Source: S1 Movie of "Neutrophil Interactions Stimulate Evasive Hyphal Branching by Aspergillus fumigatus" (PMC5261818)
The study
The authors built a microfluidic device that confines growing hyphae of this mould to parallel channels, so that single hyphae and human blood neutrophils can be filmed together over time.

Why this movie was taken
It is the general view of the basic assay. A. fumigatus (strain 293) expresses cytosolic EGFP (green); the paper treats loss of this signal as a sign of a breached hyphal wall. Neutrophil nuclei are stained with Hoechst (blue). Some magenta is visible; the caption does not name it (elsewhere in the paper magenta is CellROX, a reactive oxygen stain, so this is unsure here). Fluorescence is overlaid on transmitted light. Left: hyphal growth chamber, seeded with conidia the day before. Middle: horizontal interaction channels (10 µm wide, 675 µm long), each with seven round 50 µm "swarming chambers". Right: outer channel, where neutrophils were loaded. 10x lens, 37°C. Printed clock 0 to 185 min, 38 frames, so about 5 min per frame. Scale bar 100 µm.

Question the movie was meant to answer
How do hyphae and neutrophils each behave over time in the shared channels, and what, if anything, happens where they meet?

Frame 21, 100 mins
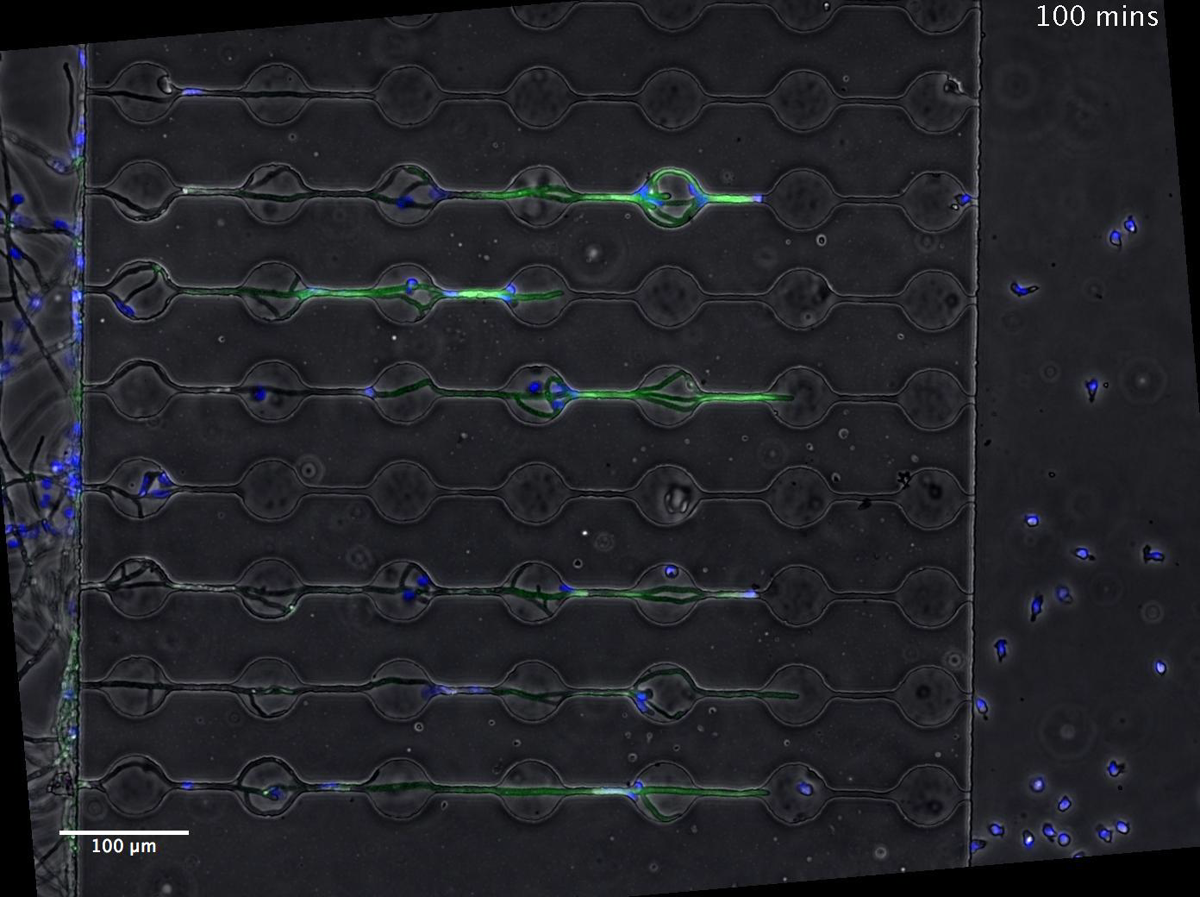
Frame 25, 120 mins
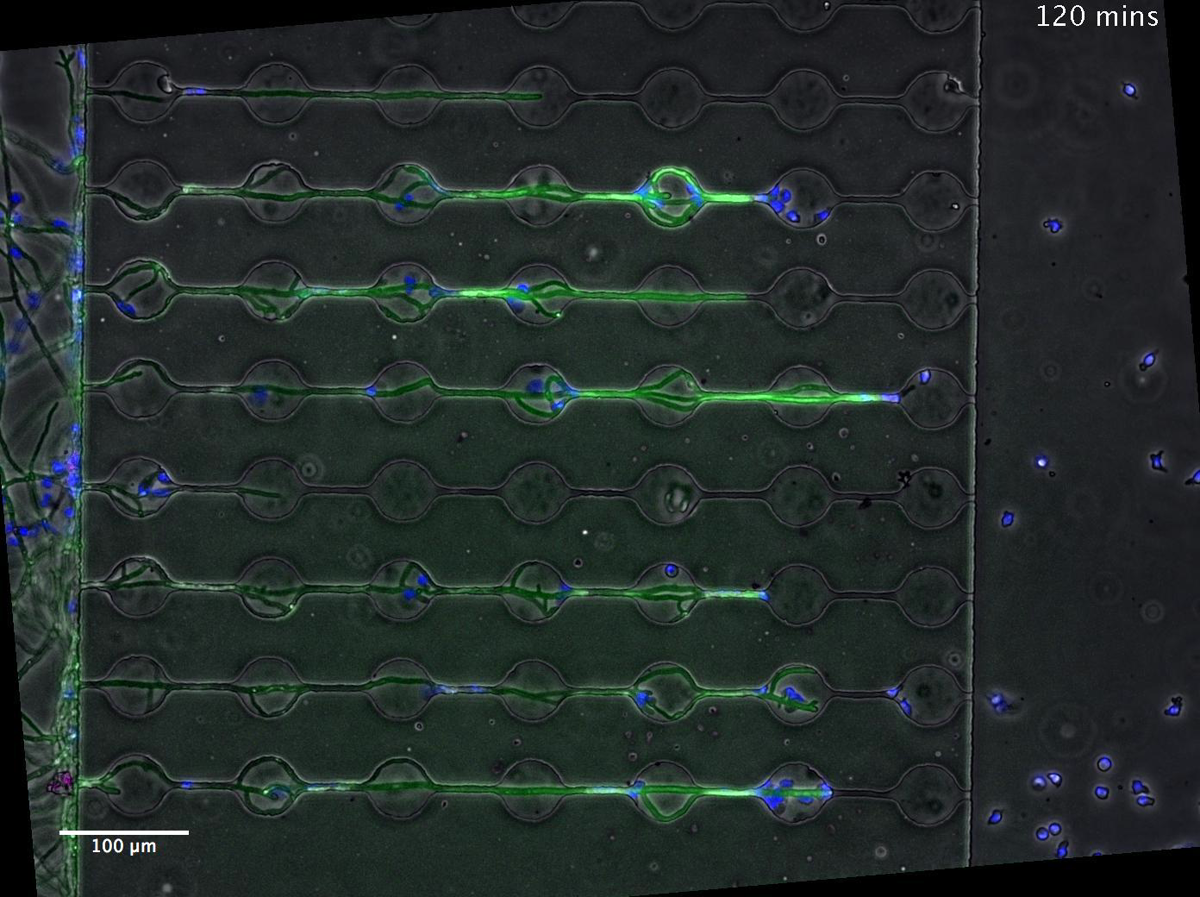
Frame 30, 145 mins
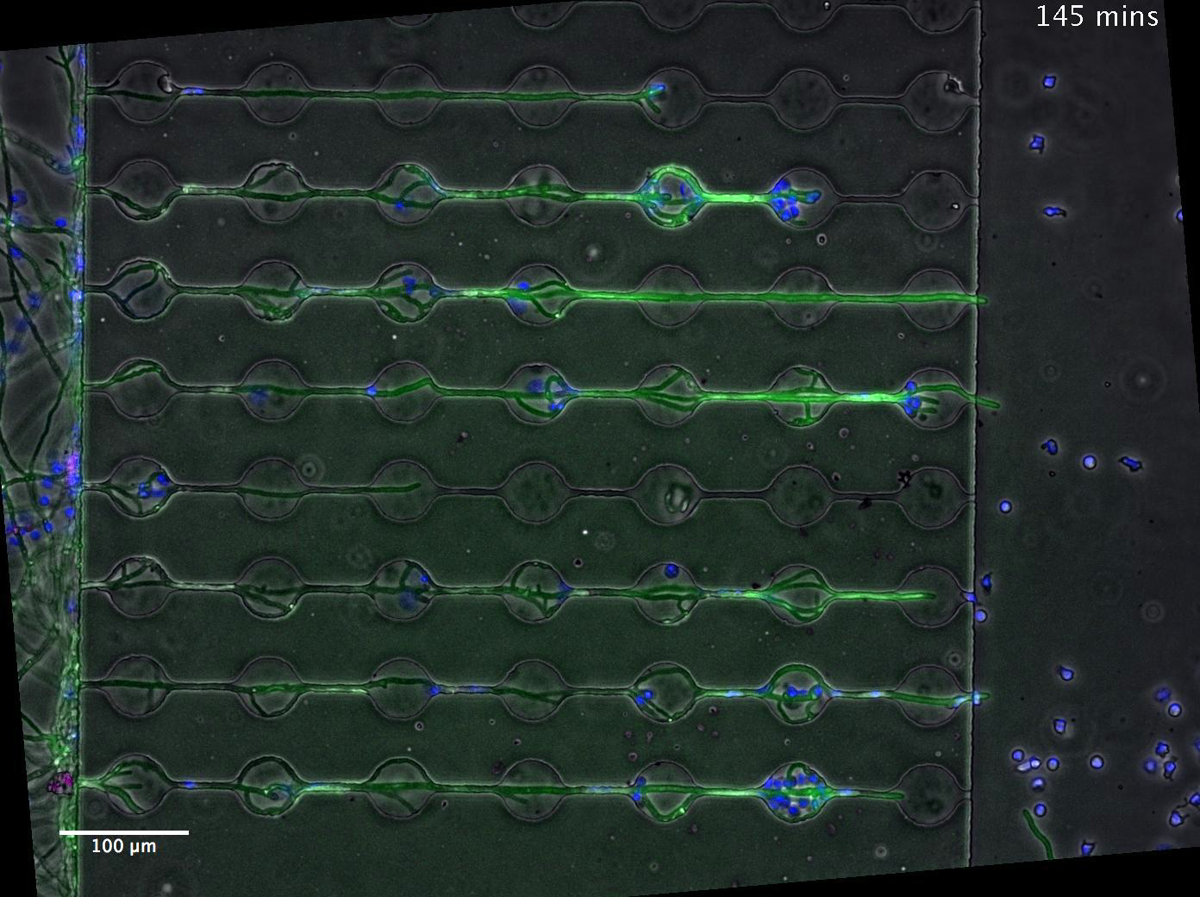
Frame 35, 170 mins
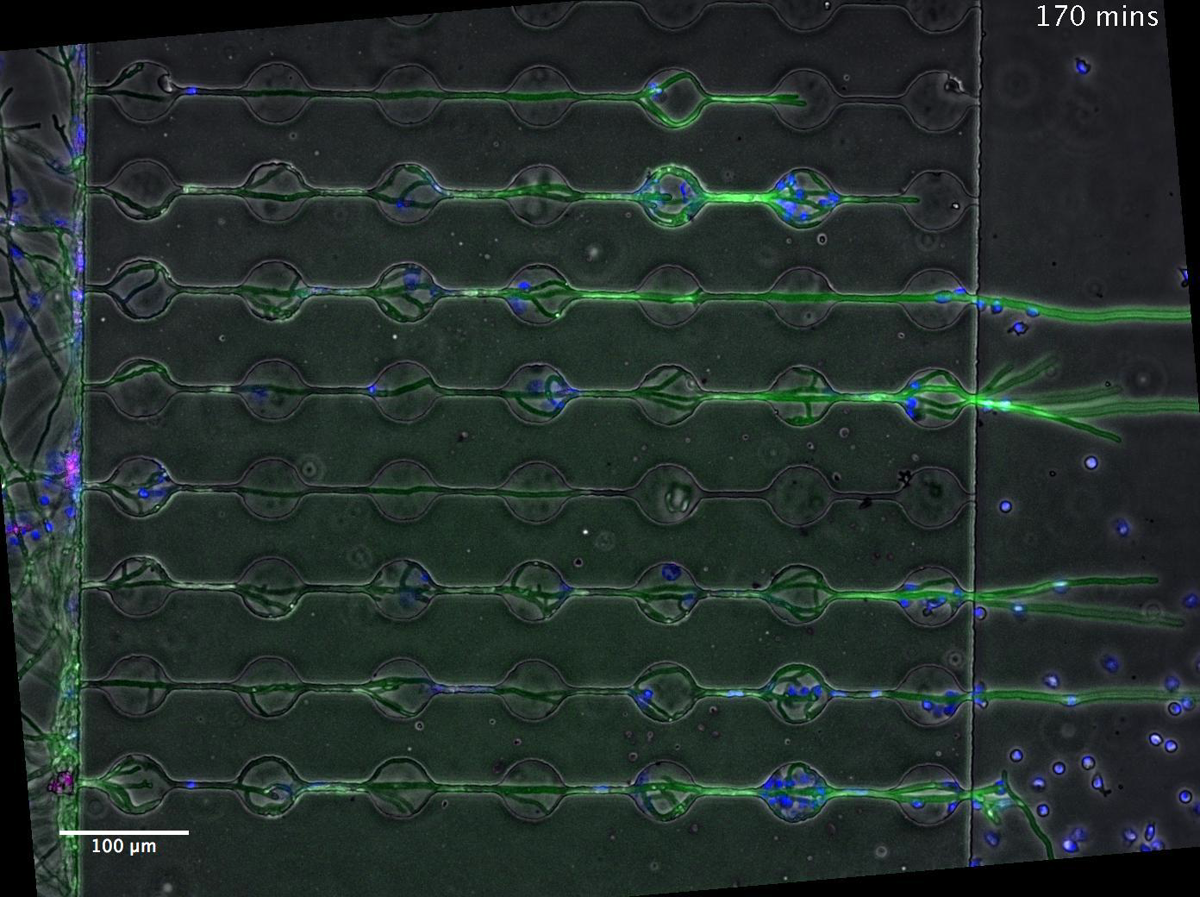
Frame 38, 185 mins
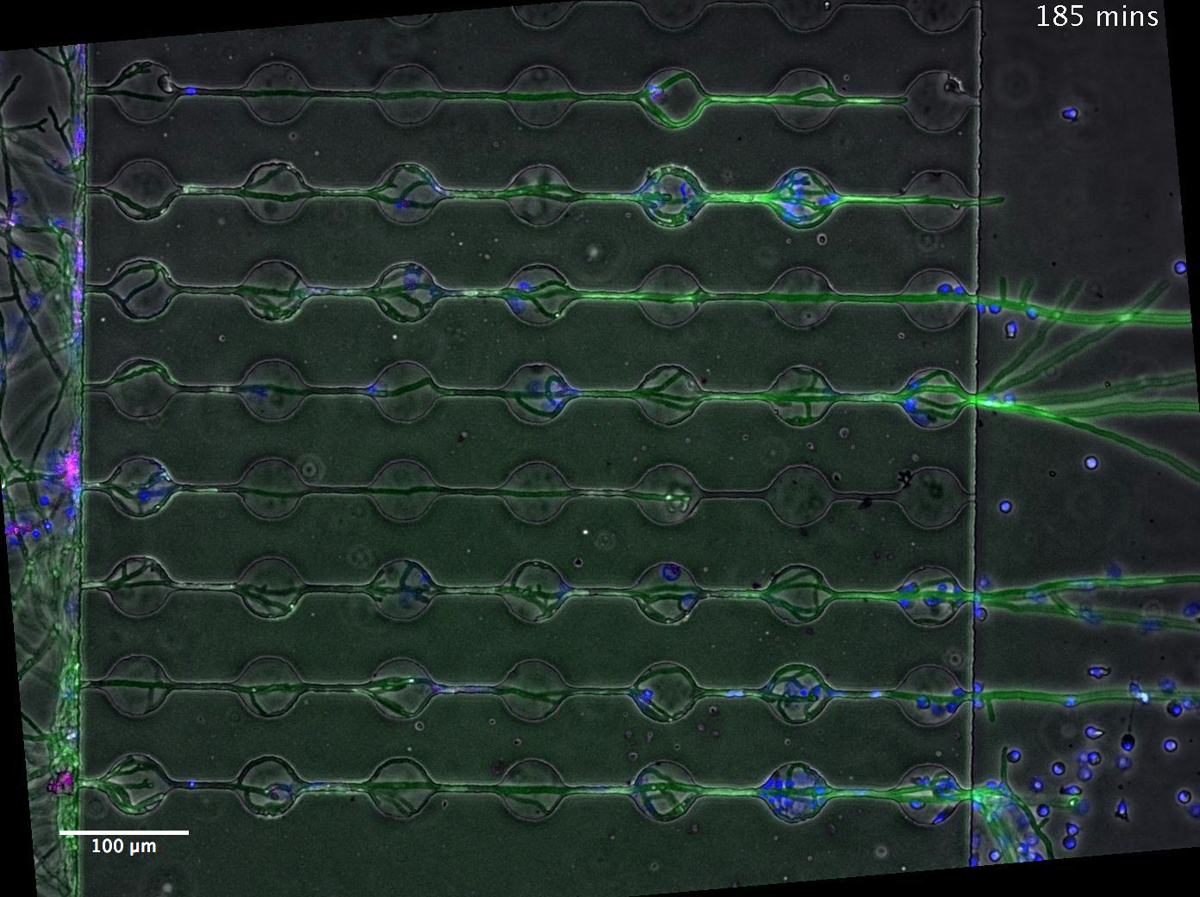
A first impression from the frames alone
A neutrophil travels with a growing apex outside the channel, does not slow it, then becomes fixed on the flank. Seen: at 150 min a neutrophil nucleus lies at the emerging apex. At 155 min a nucleus is still at the apex, about 30 µm farther out. By 160 min the tip has gone on by a similar distance while the nucleus stays nearly in place on the flank through 175 min. Tip advance looks much the same with the cell at the apex and after it is left behind. In the channels, apex contact usually went with a stall. Inference: the cell was pushed by the tip or crawled with it, then stuck. Either way, apex contact alone may not stop growth; confinement that wedges the cell in front of the tip may be needed. It could also be two different cells.

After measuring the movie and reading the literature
One neutrophil at a tip fails to stall it
In the open outer channel one mould tip (1 of 1) kept growing at about 7 µm/min although an immune cell lay over it in one frame and a cell then stayed on its side, whereas tips newly met by cells inside the shallow device nearly stopped (10 of 10 events, on 5 hyphae); the cause of the difference is untested.

What cannot be tested comes first: cell identity between frames, contact depth and any repeat of the event. There is one open-space apex contact in this movie, and none usable in the other five.

At the mouth of the second channel from the bottom a hypha enters the outer channel. Its tip advances 30-36 µm every 5 min from 135 to 165 min. At 150 min a neutrophil covers the apex in projection. At 155 min a nucleus lies about 27 µm farther out, but already 11-15 µm behind a visible tapered apex. A cell then stays on that spot while the tip leaves the field. The unslowed growth and the later fixing are seen; riding on the apex is inferred from two frames. The second example fails: that cell is about 15 µm behind the tip and gone in the next frame.

Inside the device, tips that were moving and then had a nucleus within 12 µm nearly stopped in 10 of 10 events; the outer event, under the same rule, moved 33 µm. A wider detector gave 9 of 9 or 10 of 10 against 1 of 1 outside. Against a simple rule, 14 of 46 in-device steps with a close nucleus still advanced 10 µm or more; the three fastest look like regrowth or branch escape after an earlier slowing. The ten events come from five hyphae, so even this contrast reaches only p = 1/11 and supports no general claim.

Wedging between side walls is not required: single rounded cells stopped tips in 50 µm wide chambers (Fig 6A). Those chambers are 10 µm deep and the outer channel 50 µm, so limited depth remains possible. I favour a brief or sideways contact in deep space. Against this, a channel 2 tip stopped with its nearest nucleus also about 11 µm behind it. Two different cells, a weak cell, or dilution of secreted factors also fit.

S2 largely repeats this movie, S6 begins after exit and S4 has no neutrophils.

The source paper is the nearest known work. It reports slowing, escape, single-cell effects and obstacle-shape effects, and argues that single cells act physiologically rather than by blocking. I found no comparison of channel and open-space contacts in its text or the figures viewed. Partial slowing by neutrophils and hyphal escape in open wells are also known. What is left is one event.

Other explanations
1. Two different cells at 150 and 155 min, or overlap without touch at 150 min: about 25%. For: many motile cells, 5 min gaps, deep space, hyphae blurring outside. Against: cell in focus with the tip; no second nucleus left at the 150 min spot.
2. Real apex contact, no stall because depth is not limited (nearest to the first reader's idea): about 15%. For: new contacts stalled 10/10 inside and 0/1 outside. Against: n = 1; p = 1/11 at best. Lateral wedging is not required: single rounded cells stalled tips in 50 µm wide chambers (bottom channel 25-35 min, channel 7 at 70-80 min; Fig 6A). Those chambers are 10 µm deep, so vertical confinement is open.
3. A weakly active cell, or secreted factors diluted in the deeper channel: about 10%. For: the paper finds iron chelation and lactoferrin slow tips (Fig 8B). Not tested here.
4. Cell pushed forward by the tip: about 5%. For: nucleus moved 27 µm and tip about 36 µm. Against: no intermediate frame, crawling suffices.

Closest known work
PMC5261818 (opened, source; nearest): same assay and movie; reports slowing on contact, tip escape, single-cell branch induction and obstacle-shape effects. Left as new: one open-channel tip overlapped by a cell without slowing.
PMC6465576 (passages opened): same kind of device; neutrophils alone lowered mean hyphal speed only to about 6 µm/min; no single open-space contact in those passages.
PMC10174577 (passages opened): in open wells some germlings extend hyphae beyond neutrophil clusters; no tip speed per contact in those passages.
PMC4371639, PMC6613077, PMC8092280 (abstract openings only): contact or confinement effects on tips without immune cells. PMC8053999 (abstract opening only): macrophages fold Candida hyphae.
The searches cover titles and abstracts only.

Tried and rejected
Drift and scale checked. Rejected: the 145 min mouth nucleus as the traveller; the channel 4 cell as a second example; S2 as an independent repeat (Example 3 matches channel 2 at correlation 0.84-0.93 with a constant 15-frame offset, Example 2 matches channel 4 at 0.84; Example 1 only by eye, correlation 0.57-0.61 with a cropped search window; a first run gave no output). The tracked tip of channel 3 at 150 min (1060 px) overshoots the visible tip (about 1038 px), a tracker error. The first detector missed refractile cells, so the contact test was repeated with a wider one; it still found only one outer contact within 12 µm. A channel 6 outer cell at 150 min fell just outside the limit (12.4 µm; next step 36 µm) and is not counted. Pooled outer speeds were not used as evidence.

